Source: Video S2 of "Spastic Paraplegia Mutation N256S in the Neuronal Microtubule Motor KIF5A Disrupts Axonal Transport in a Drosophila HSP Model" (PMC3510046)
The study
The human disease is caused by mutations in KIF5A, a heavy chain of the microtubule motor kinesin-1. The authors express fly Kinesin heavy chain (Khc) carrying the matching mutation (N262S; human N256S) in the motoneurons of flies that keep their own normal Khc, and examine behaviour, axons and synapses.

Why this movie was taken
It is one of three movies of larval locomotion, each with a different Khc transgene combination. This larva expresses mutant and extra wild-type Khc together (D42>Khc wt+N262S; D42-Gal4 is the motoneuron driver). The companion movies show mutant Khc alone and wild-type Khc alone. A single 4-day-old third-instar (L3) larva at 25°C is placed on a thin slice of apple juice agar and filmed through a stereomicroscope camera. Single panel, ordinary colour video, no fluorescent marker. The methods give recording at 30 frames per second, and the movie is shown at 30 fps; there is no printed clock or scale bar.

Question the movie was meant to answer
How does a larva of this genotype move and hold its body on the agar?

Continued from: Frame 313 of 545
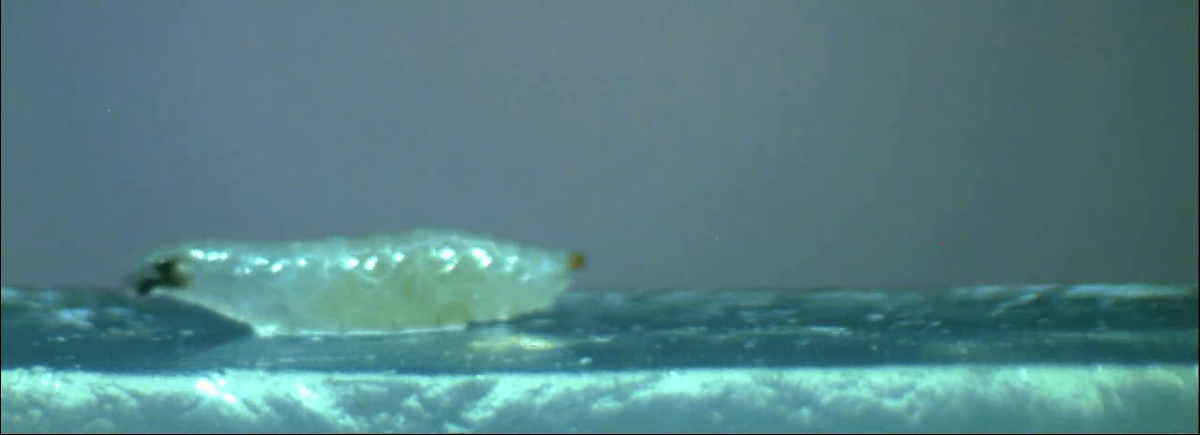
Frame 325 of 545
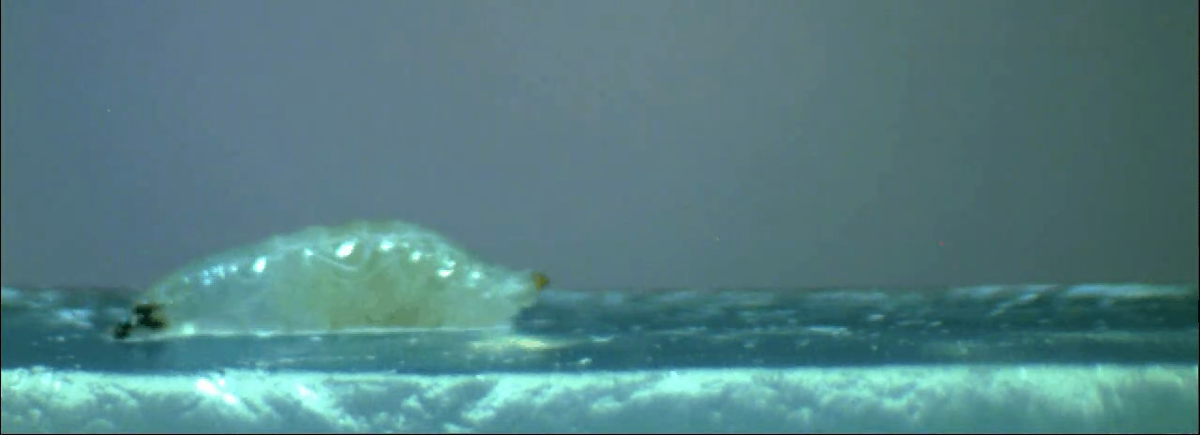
The larva ends its fifth lift-and-lower cycle and probably starts a sixth stride at once. The tail lands just before the head, as in the third cycle: ventral contact spreads back under the last segments while the mouthparts are still slightly off the agar. The head then curls down, the mouthparts plant a little further forward, and contact extends almost to them. Both landings take under a fifth of a second, though repeated video frames blur the exact speed. So landing order varies between strides while the tail-then-head lift does not, as expected if lifting follows the wave and lowering is largely passive.

With the mouthparts held, the grounded tail then slides forward, the mid-body hump deepens and the back ahead of the spiracles turns concave. Posterior muscles have probably begun shortening against the head anchor. The spiracles have barely tipped up, so this could still be normal stride onset. It becomes further evidence of a dorsal bias, and of incomplete rescue, only if the underside peels away again.

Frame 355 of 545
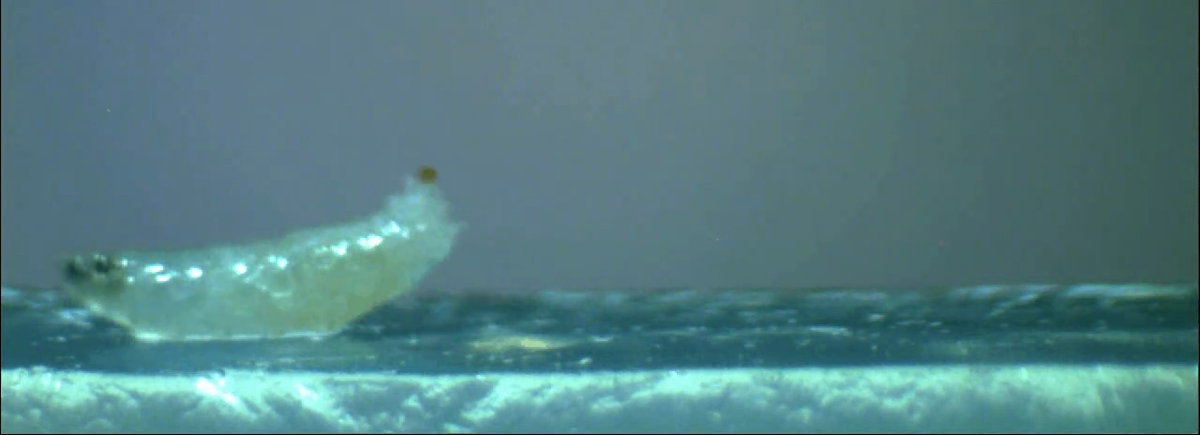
The larva turns its sixth stride into another full flip, so the slight tilt in the last note was its onset and adds to the evidence for a dorsal bias. For about half a second the spiracles tip up and forward and the posterior back becomes concave, while the underside stays nearly grounded. The underside then peels away within about a third of a second and the tail swings upright, so dorsal shortening again precedes ventral release. The hump travels headward and flattens as the pale internal loop tightens, consistent with a forward-moving contraction wave.

The mouthparts draw inside the pale head tip while that tip still touches the agar, which favours muscular retraction of the hooks. The head then lifts within about a sixth of a second, leaving roughly three fifths of the original ventral contact, and the tail has begun to sink slightly.

Wave order persists while posture fails in the same way each time. Incompletely compensated kinesin-1 transport could weaken ventral output, but biased circuit drive is not excluded.

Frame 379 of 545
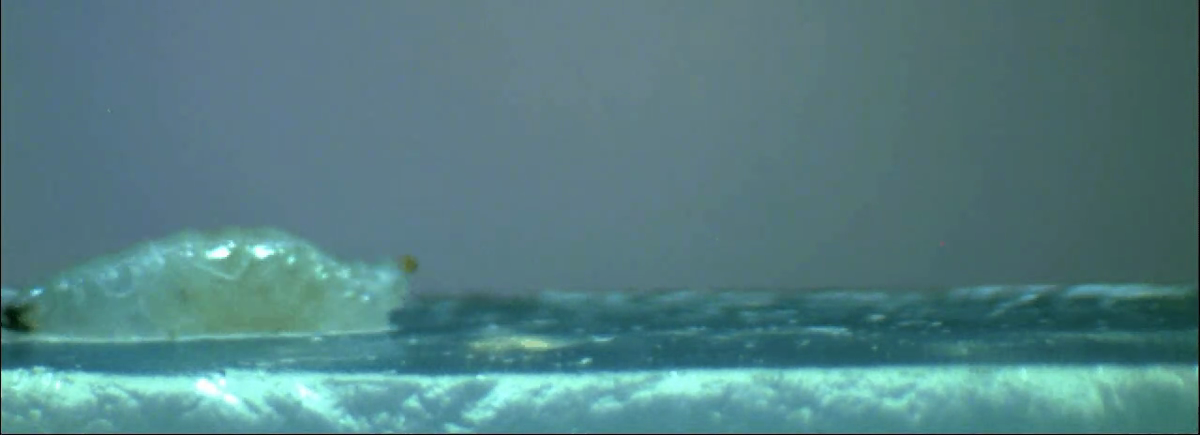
The larva finishes its sixth lift-and-lower cycle and probably starts a seventh stride. Over the first 0.4 seconds the head extends: the mouthparts slide out beyond the pale tip and reach forward while the tail sinks from steep to almost level. Both ends are airborne then, so lowering the tail again needs no head anchor. The tail lands next, within about a tenth of a second, as ventral contact spreads back under the last segments; the head settles just after. Tail-first landing has now occurred in the third, fifth and sixth cycles.

The back turns from concave to humped and the pale internal loop opens, so dorsal tension is probably falling, with gravity and body fluid helping. Almost at once the spiracles move forward and tip up and the posterior back dips, while the underside stays grounded. This dorsal-first onset could still be normal. If another flip follows, it would strengthen the case for incomplete rescue of kinesin-1 function, though not separate it from biased circuit drive. The head has reached the field edge, so its advance cannot be judged.

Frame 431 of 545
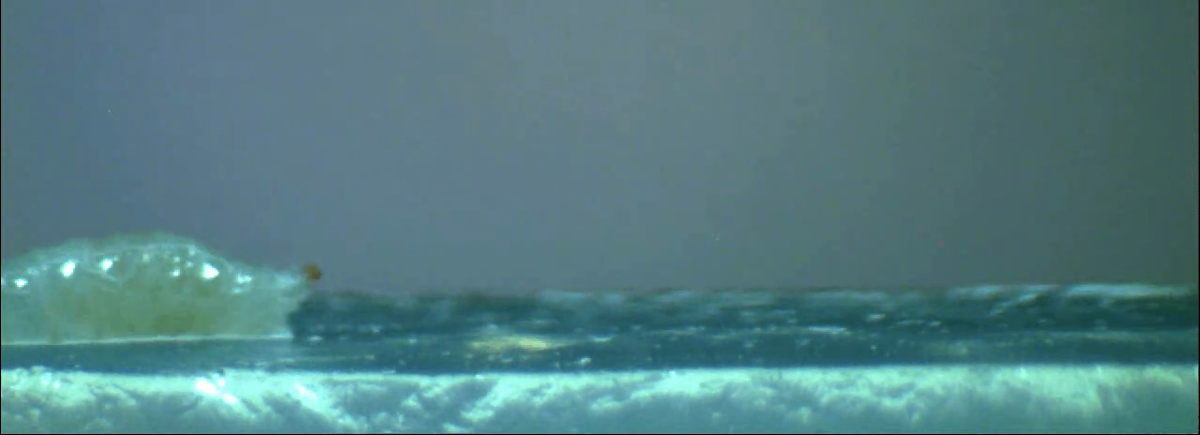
The larva turns its seventh stride into another full flip and recovery, so the small tilt in the last note was its onset. The spiracles tip up and the posterior back turns concave for about a third of a second with the underside nearly grounded. The ventral surface then peels away quickly as the tail rears upright. Dorsal shortening has led ventral release in every onset seen clearly.

Peeling continues headward for another half second, even as the tail begins to sink, and the pale internal loop stays tight, so the contraction has probably moved forward while the last segments relax. The tail then drops fast and ventral contact spreads back, landing a little over a quarter of a body length ahead. Propulsion therefore survives, with about 1.9 seconds from one tail landing to the next.

The head leaves the field mid-stride, so its lift and landing cannot be judged. Persistent dorsal bias with preserved wave order still fits incompletely compensated kinesin-1 transport, though biased circuit drive remains possible.

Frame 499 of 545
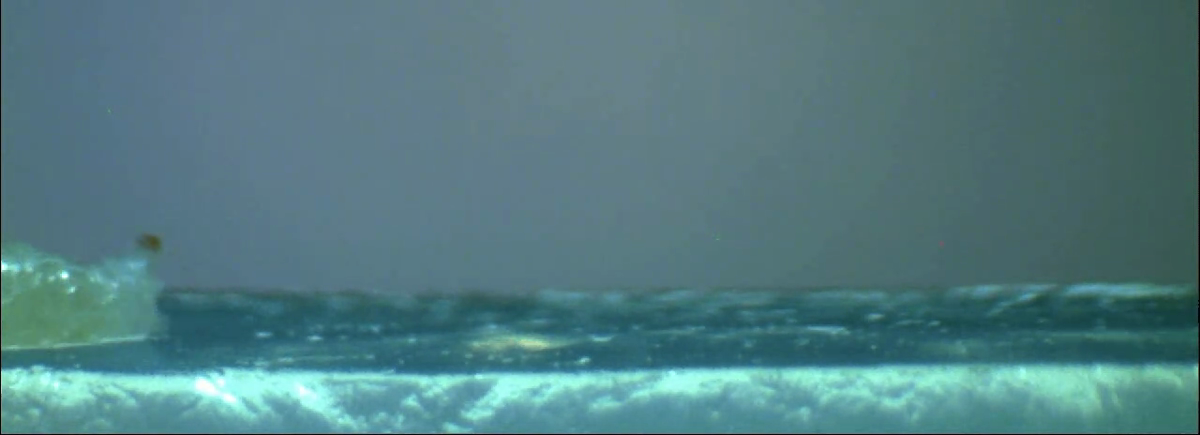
The larva runs through an eighth flip and recovery, then probably starts a ninth stride. The spiracles first tip up and forward with the underside grounded, then the last segments swing nearly upright within about 0.4 seconds. For roughly another third of a second the ventral contact keeps peeling headward and the whole rear tilts into a ramp, as expected if the contraction spreads into more anterior segments.

The tail falls to almost level in about 0.4 seconds, while the rear contact edge barely moves. Contact then spreads back under the last segments, well ahead of their previous hold. Rapid lowering again argues against sustained tail contraction and could be largely passive.

The spiracles soon tip up again above a concave back, though this lift could still be normal. Repeated flips with preserved wave order and advance suggest persistent weak ventral output, probably from incompletely compensated kinesin-1 transport; biased circuit drive remains possible. The head is out of view, so its role cannot be judged.

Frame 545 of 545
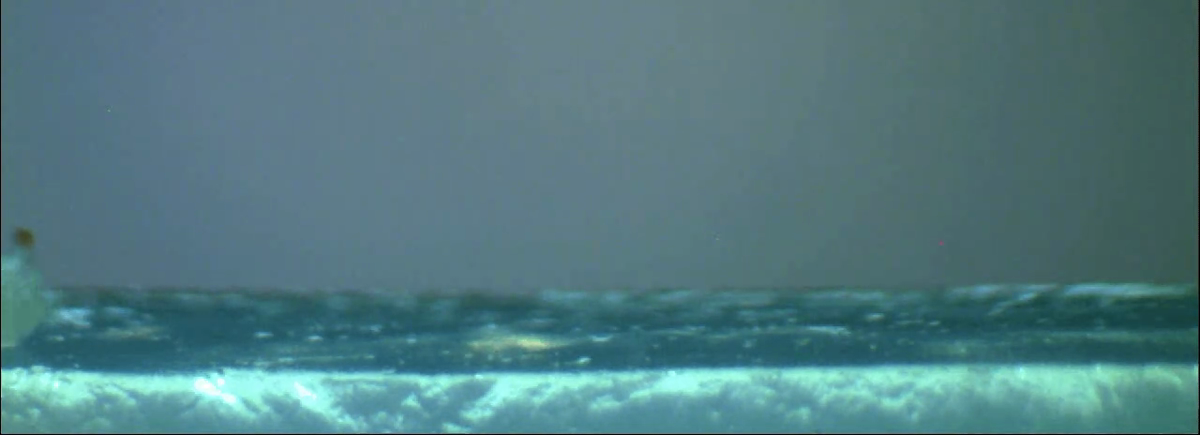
The larva completes a ninth flip and recovery, so the small lift in the last note was its onset, and it begins a tenth before leaving view. The spiracles swing up within about a quarter second as the last segments peel free. By half a second the whole visible rear is a ramp, consistent with contraction spreading headward. The tail is nearly level about a quarter second later while its underside is still raised, then lands well ahead of its previous hold. The spiracles soon tip up over grounded segments, and the last segments finally start to peel away again.

This cycle takes about 1.5 seconds from one ventral release to the next, roughly half as long as the first, yet the posture persists. That favours a dorsal-ventral imbalance in each posterior contraction, not slow crawling or fixed paralysis. Incompletely compensated N262S Khc probably contributes through weak ventral motor output, but biased circuit drive remains possible. How much wild-type Khc rescues needs the companion larvae.

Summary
The larva crawls by forward peristalsis: motoneurons drive segmental muscles in a tail-to-head wave around a fluid-filled body, with the mouthparts providing a front anchor. It starts compact, underside down, at the onset of a stride. It then completes nine lift-and-lower cycles and begins a tenth in about 18 s (the posture is renewed only about every fourth frame, so timing is good to roughly 0.13 s).

In each cycle the spiracles tip up, the posterior back turns concave in strides seen clearly, and the last segments peel off the agar and rear, often nearly upright (peaks near 0.7, 3.8, 6.2, 8.1 and 9.9 s, and later). Ventral release spreads headward. While the head is visible, it lifts after the tail. Both ends then extend and the tail lands, about 1.2 s after the first flip but usually within a second. Ventral releases are 2.8 s apart at first and 1.5 s apart at the end. The larva advances about 1.4 body lengths in its first five strides (0–11 s), roughly a quarter of a body length per stride. Its head leaves the field from about 13 s, and most of its body by the end.

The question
This larva crawls forward rhythmically but flips its tail dorsally in every stride. The tail's underside is flat at frames 1 and 325, nearly lowered at 139, steeply raised at 237, and rising again at 545. It is therefore not locked upward or paralysed.

The companion larvae, one per genotype, put this in context. The larva with extra wild-type Khc alone also lifts its tail, but its spiracles rise only about 0.06–0.08 body lengths per stride, against 0.3–0.4 here, and its tail never rears. It gains about the same distance per stride, at about 1.3 s per stride. The larva with N262S alone stays in place with its tail down and its head raised. Adding wild-type Khc thus goes with restored crawling but not normal posture, which looks like partial rescue. In other work, kinesin-1 mutants show rhythmic tail elevation from paralysed posterior ventral muscles (PMC3762770), and a tail raised beyond 40° is scored as a robust flip (PMC3694009); here it reaches roughly 70–80°. The companion axon movies fit a transport defect: far fewer mitochondria move in this genotype than with wild-type Khc alone. Single animals, and possible dilution of the mutant transgene by a second one, limit the claim. Weak ventral motor output remains an inference.

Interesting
1. The posterior back becomes concave before the underside releases. Dorsal muscles may shorten earlier or harder than ventral ones. I am confident of the sequence. The wild-type-Khc larva also tips its spiracles slightly over a grounded tail, but without the deep concave bend, so the depth is what differs. Wet agar may also hold the underside down. Muscle calcium imaging in side view, with ventral and dorsal motor-nerve recordings across genotypes, would test it.

2. The head also rears steeply after the tail in the early strides, whereas the wild-type-Khc larva keeps its head low and the N262S larva holds its head up. The dorsal bias may not be limited to segments served by the longest axons, or the larva may be searching. Confidence is moderate. Compare head angles in many larvae, and test junction strength and axonal cargo in anterior and posterior segments.

3. Lift order stays tail-then-head, but landing order varies: head first in cycles 1, 2 and 4, tail first in 3, 5 and 6. Lifting may follow the central wave, while lowering depends more on relaxation, fluid pressure and gravity. Confidence is moderate for the pattern, low for the mechanism. Image muscle calcium during lowering, and film larvae on inverted agar to change gravity's direction.

